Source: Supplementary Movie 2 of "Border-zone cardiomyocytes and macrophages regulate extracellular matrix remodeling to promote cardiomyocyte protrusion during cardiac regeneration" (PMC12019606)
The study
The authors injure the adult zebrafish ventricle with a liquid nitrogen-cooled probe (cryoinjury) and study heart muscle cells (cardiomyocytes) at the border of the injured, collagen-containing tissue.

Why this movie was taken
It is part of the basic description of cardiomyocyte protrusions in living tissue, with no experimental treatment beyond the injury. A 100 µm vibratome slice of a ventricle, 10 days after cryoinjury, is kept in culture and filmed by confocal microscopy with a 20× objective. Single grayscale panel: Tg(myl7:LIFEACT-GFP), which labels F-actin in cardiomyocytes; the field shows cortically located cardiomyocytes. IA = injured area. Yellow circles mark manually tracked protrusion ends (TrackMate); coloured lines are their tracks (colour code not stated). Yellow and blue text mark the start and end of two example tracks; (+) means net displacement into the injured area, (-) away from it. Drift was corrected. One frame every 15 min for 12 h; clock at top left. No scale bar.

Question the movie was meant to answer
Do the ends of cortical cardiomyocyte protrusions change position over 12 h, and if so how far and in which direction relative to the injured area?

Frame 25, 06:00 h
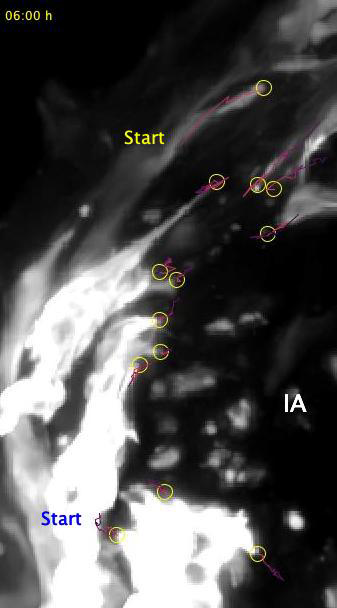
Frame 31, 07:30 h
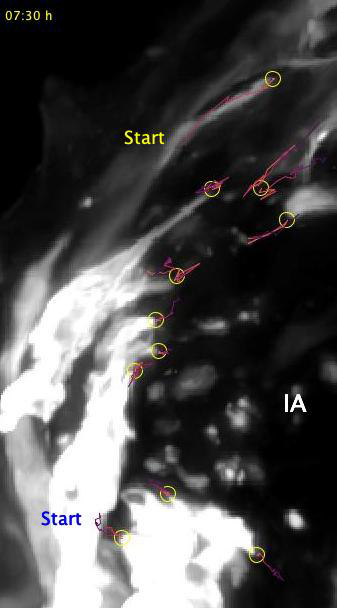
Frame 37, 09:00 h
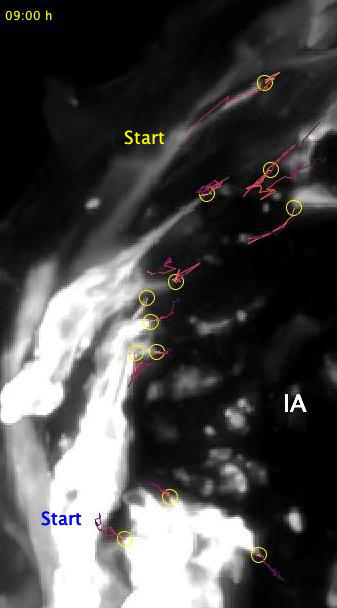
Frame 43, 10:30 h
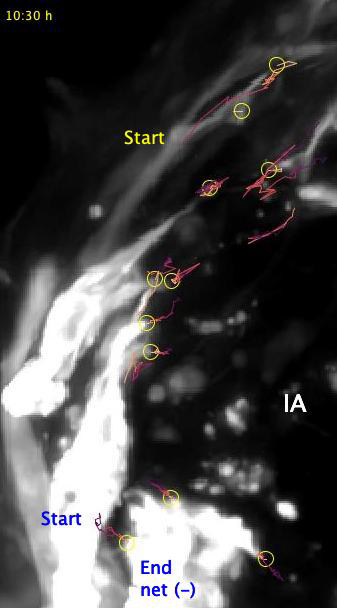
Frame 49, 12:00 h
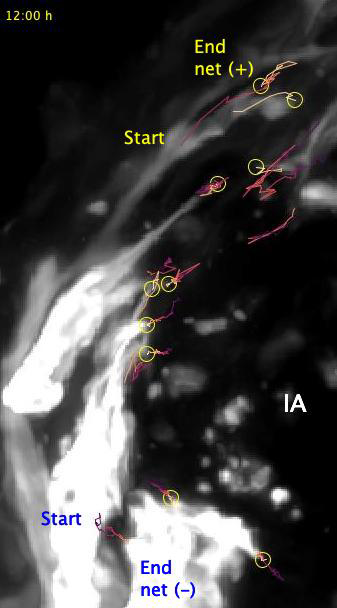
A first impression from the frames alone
The side branch overtakes the retreating original tip and carries a swelling behind its end. Seen: a branch marked at 10:15 jumps ahead and finishes beyond the original leading end, which retreats from about 11:15. A rounded swelling lies just behind the branch end at 11:30-12:00. Established: migrating cells in other systems can steer by choosing among branches, sometimes followed by nucleus or cell-body movement. Inference: this may be leading-branch replacement, with the swelling a nucleus or cell body moving into the process, or a local actin pool. It bears on the unanswered question of whether cell bodies follow protrusions. The net (+) label on the first tip misses the handover.

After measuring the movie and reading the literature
Heart muscle process sprouts branch as tip shortens
In the last two hours of one film of a regenerating zebrafish heart slice, one heart-muscle process grew a side branch with a bright rounded end while its older tip shortened, but this was seen once and nothing shows a nucleus or cell body moving along with it.

Regenerating zebrafish heart muscle cells push thin processes into the wound. Does one process, late in this film, replace its leading tip by a side branch carrying a nucleus or cell body? The decisive tests (nuclear channel, single-cell membrane label, depth, more events) cannot be run on these projected one-channel films. All that follows rests on one event in one process.

Supplementary Movie 1 shows the same tissue almost free of tracking marks. The branch is real. The lower flank is dark to 10:15 and bright at 10:30, when a web hangs from the shaft with no dark gap between them; 15 minutes later it is a strand parallel to the old one. It finishes ahead of the old tip's final position, but not ahead of the furthest point that tip had reached at 10:00.

The old tip withdraws, earlier than the first reader said. It peaks at 10:00 and loses 17 pixels, about 6 µm, by 12:00; the largest earlier fall over an equal time is 6 pixels. This coincidence favours a link. Against one, the fall starts 15 minutes before branch signal is measurable, from an unusual high, leaves its former range only in the last two frames, and the tip is shortened, not lost. A further lobe emerges on the same flank at 12:00. The film shows coincidence, not replacement.

The swelling is the end of the branch itself, bright from 10:45-11:00 and widening from about 1.3 to 4 µm. It forms there rather than travelling out along the shaft, while the thick junction behind it slips slightly back. A bright spot of this size in an F-actin reporter is not what a nucleus should look like. Similar bright ends occur on this process at 05:45, followed by extension, and on a neighbour at 06:00-07:00, followed by its loss. The likely reading is ordinary protrusion turnover with an actin-rich bulb; rounding from long culture, or an overlapping second cell, is not excluded.

No repeat was found in either trabecular movie (0 of 2), which use another reporter and are a weak test. The paper reports extension and retraction, plots both ends as separate tracks in Supplementary Fig 2C, and shows the event unmarked in Fig 2C. It does not describe branching, and leaves open whether protrusion leads to migration. Competition between arms of branched cells is known in cultured endothelial cells and macrophages. The imaged line carried a nuclear reporter, so existing data may settle the cell-body question.

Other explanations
1) Nucleus or cell body moving into the branch: about 0.05. Against: the swelling is bright in an F-actin reporter (a nucleus is expected dark: established knowledge); it builds up at the end from frame 44 rather than travelling along the shaft; it is about 1.3-4 µm wide; the thick junction of the process slips slightly back, (91,63) at frame 30 to (85,68) at frame 48 (it reads (93,70) at frame 49, where the new lobe arises). For: no direct evidence. The methods list myl7:nls-DsRed in the imaged line, so the decisive channel may exist but is not published in these movies.
2) A second overlapping cardiomyocyte at another depth: about 0.20. For: several strands overlap, the branch strand at frame 44 seems to have its own base, depth is lost. Against: no dark gap between shaft and web at frame 43, though projection could hide one.
3) The swelling is a separate cell, debris, or a macrophage holding cardiomyocyte material: about 0.10. For: the paper saw such macrophages, and bright bodies lie in the wound. Against: continuous with the strand in frames 44-49 and advancing with it.
4) Late culture damage or phototoxic rounding: about 0.15 (can coexist with the main reading). For: mean movie intensity falls from 81 to 67; the end widens and dims at frame 49. Against: a bulb at frame 24 on the same process was followed by extension (40.2 to 47.4 M1 px).
5) Drift or focus artefact: about 0.03; neighbouring processes look unchanged.
These overlap and do not sum to one.

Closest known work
Nearest opened: PMC12757058 (passages): branched HUVECs and macrophages on hexagonal networks, protrusions compete by seesaw oscillations of tip actin, with winning and losing arms. Same: one arm grows while another shortens, with actin-rich ends. Differs: cultured non-muscle cells, many decisions, a model. New here: only that one such event is seen in an adult regenerating cardiomyocyte process in a tissue slice; competition is not shown.
PMC12019606 (source, opened): same field, both ends tracked; branch origin, handover and swelling not described.
PMC12702683 (abstract only): zebrafish brain endothelial tip cells extend and retract protrusions before directional migration; other cell type.
PMC8489017 (searched inside): cultured zebrafish heart slices, proliferation; protrusion, migration and branch words hit only the reference list.
PMC7274905 (AP-1 and cardiomyocyte protrusion): could not be opened.

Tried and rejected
Circle detection by colour blobs failed; a ring template worked but missed the old-tip circle at frame 48. Half-maximum areas of the swelling merged with the neighbouring strand, so line widths were used; horizontal width at frame 47 still merges. The Movie 2 drift test is biased to zero by static overlay and saturation; Movie 1 also gave zero, after the authors' alignment. At threshold 35 the tip reading jumps at frames 41 and 44 (35.8 and 42.1) because the old strand is dim; thresholds 25 and 30 agree on the trend. My first idea that the old tip's retreat was within earlier fluctuation was rejected by the window test. Nucleus following the branch was rejected.

